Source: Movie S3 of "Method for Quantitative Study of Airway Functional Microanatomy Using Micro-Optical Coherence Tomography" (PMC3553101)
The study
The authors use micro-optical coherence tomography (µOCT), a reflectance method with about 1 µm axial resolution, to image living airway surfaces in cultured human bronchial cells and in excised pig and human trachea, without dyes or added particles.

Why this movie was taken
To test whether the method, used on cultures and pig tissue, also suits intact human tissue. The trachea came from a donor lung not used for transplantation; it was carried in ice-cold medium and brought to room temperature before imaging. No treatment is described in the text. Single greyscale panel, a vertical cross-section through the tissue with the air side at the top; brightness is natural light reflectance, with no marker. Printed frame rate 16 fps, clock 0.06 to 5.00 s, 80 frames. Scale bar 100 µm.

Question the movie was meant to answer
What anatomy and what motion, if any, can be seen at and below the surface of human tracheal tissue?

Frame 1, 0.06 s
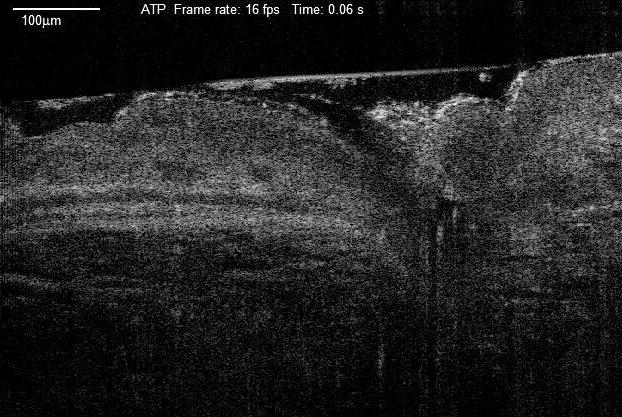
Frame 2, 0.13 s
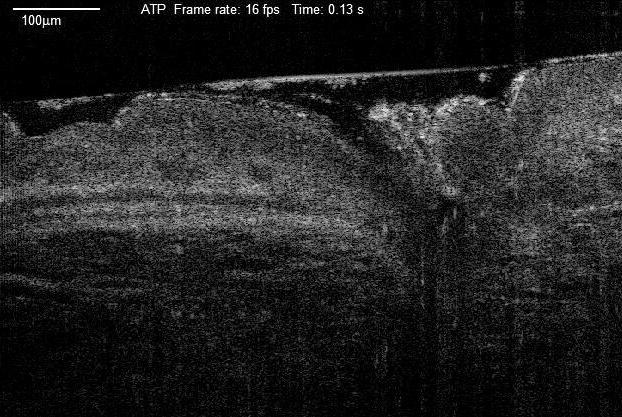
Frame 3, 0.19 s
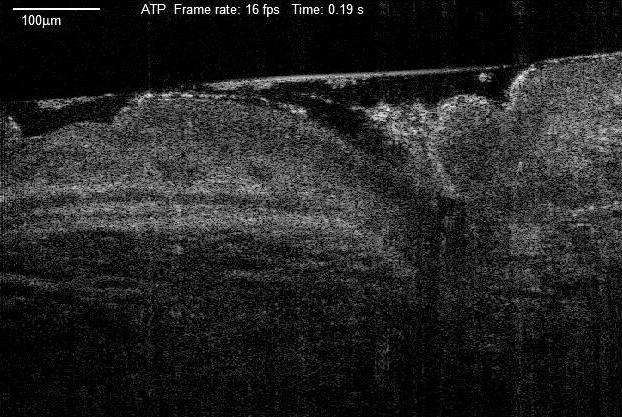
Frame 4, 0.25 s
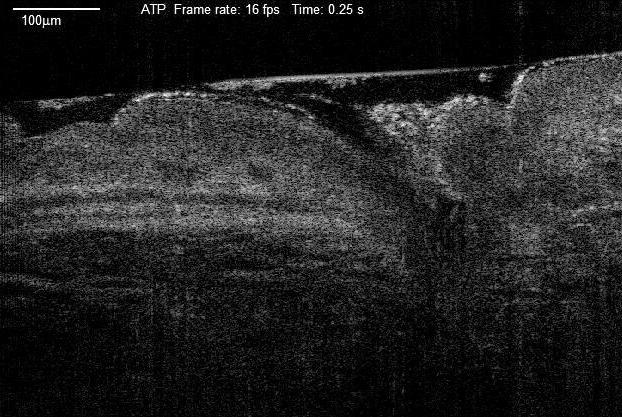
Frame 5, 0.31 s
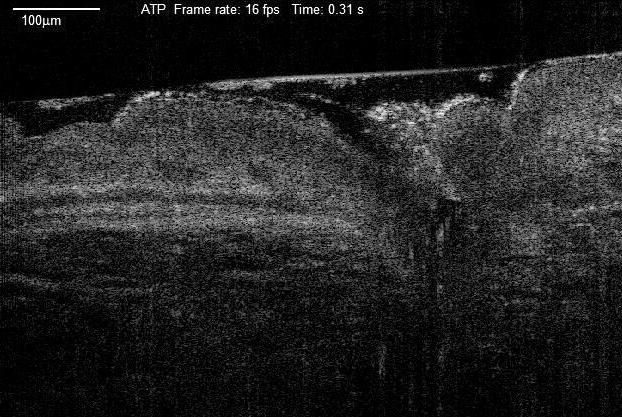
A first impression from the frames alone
The shoulder's apparent beat interval changes in blocks, from about four frames to three and back. Seen in the kymograph: pulses are about four frames apart near frames 5-13 and again near frames 52-67, but mostly about three frames apart between roughly frames 16 and 49. Pulses are also weaker and more smeared around frames 35-50. Steady sampling of one constant rate should mix three- and four-frame gaps evenly rather than in blocks. Inference: either the cilia change rate or phase within about a second, or two patches with slightly different rates share this line and interfere. If the rhythm is aliased, a small change in a fast beat would look like this large slow change.

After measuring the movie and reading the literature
Neighbouring patches of airway cilia keep different time
In one movie of human windpipe tissue, a patch of cilia about 25 micrometres wide changes its apparent rhythm over five seconds, while the patch touching it keeps a nearly constant and slightly different rhythm; why this happens is not settled.

What cannot be decided comes first. Five seconds at 16 fps do not show whether this patch holds two overlapping rhythms or one rhythm that changes. No surrogate comparison of these two was run, and the slips are too few to test coupling. Everything below is one movie, one donor, one border.

The first reader saw the pulses on the left mound's shoulder go from about four frames apart to three and back. The rhythm does change, though less tidily: gaps alternate early, run 3 3 3 3 in frames 17-29, become irregular and weak in 33-47, and lean to four later. A constant rate should give an even mixture, and here it fits worse than its matched null (R2 0.40 versus 0.60, p = 0.001).

The strongest evidence is the adjoining patch. In 7 of 7 columns at x = 315-333 the phase stays within 0.03 cycle of 4.37 Hz, while in 8 of 8 columns at x = 291-312 it gains 0.65-1.92 cycles. Columns overlap, so these are not independent counts, but uneven frames would affect both sides. The border is a few micrometres wide. The patch is not the only unsteady place: the crest also fails the constant-rate test (p = 0.007), and the neighbour varies slightly in local rate. A second region within the patch gave only p = 0.061.

For overlapping groups: lines at 4.16 and 4.76 Hz have different spatial maxima, two lines raise R2 to 0.66, and the strong stretches run at their mean rate. Three of four low points fit their expected spacing only roughly. Against: the frame-36 dip, dips that columns 306-312 do not share, a dominant mode of 76%, and nearly equal line spacing. All three thirds also go nearly flat together around frames 55-67, and the middle third's deviation is about one whole cycle, which could be an unwrapping error at low amplitude. I put overlap at 50% and one changing group at 40%.

True beat rate is unknown: 4.4 and 11.6 Hz look alike here, and human tracheal cilia have been measured near 12 Hz. Aliasing would reverse which patch is faster and make the 0.39 Hz difference only about 3%.

It did not repeat in two usable movies, one of which was too poor to test. The paper gives only anatomy for human trachea. Frequency patches in zebrafish, slips in Volvox and mixed frequencies in human bronchi are known. What remains is one example of a sharp rate border in human trachea. Recording at 100 fps or more for tens of seconds, seen from above, would settle it.

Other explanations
(1) One ciliary group truly changing rate or phase within about a second: about 40%. For: dominant spatial mode 76%; phase relative to the neighbour is nearly flat together in 3 of 3 thirds around frames 55-67; equally spaced lines. Against: separate maps of 4.16 and 4.76 Hz, different phase course in the middle third. A surrogate test of one drifting source against two steady ones was not run. (2) Constant rate merely sampled at 16 fps: about 3%. For: makes a 3/4 mix; one patch region gives p = 0.061. Against: p = 0.001 at the patch centre and 3 of 3 thirds. (3) Uneven frame timing or common driver: about 2%. Against: 7 of 7 neighbouring columns hold 4.37 Hz while 8 of 8 patch columns drift. (4) Movement of tissue or scan plane bringing other cilia into view: about 5%. For: a 2 um section could not reveal out-of-plane motion, and no drift was measured by registration. Against: fixed bright strands stay in place in the 32 viewed frames and the neighbour is steady.

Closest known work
Nearest: PMC9940908 (opened by passages), zebrafish nose and brain: beat frequency lies in patches, coherence lost by 20-30 um. Same kind and scale; what is left as new is one example in intact human trachea, followed in time across its border. PMC11444503 (opened): human bronchi and ferret trachea with the same method; non-metachronal areas with several frequencies, subregions with multiple peaks rejected. This already covers much of the human case. PMC4528573 (opened): Volvox; groups of different rate, recurrent slips and double spectral peaks. PMC8827335 (opened): excised tracheas of six species; disordered waves. PMC7468155 (opened): human trachea, mean CBF about 12 Hz. PMC10394421 (opened): CBF maps in cultures. PMC3973360, PMC4113993: abstracts only, paired flagella and slips.

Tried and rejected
Rejected: common frame timing; plain sampling of a constant rate at the patch; leakage from the neighbour, which explains only 4, 8 and 16% of the three thirds. Not sufficient: two steady lines alone (R2 0.66; frame 36 dip; dips not shared by columns). Not run: surrogate comparison of one drifting source with two steady ones; locking test (too few slips); image registration. Unused: deep-tissue traces (deep control 2.73 Hz). A check returned nothing; a check failed; a check failed at plotting but printed a table that included clock-text pixels, ignored.

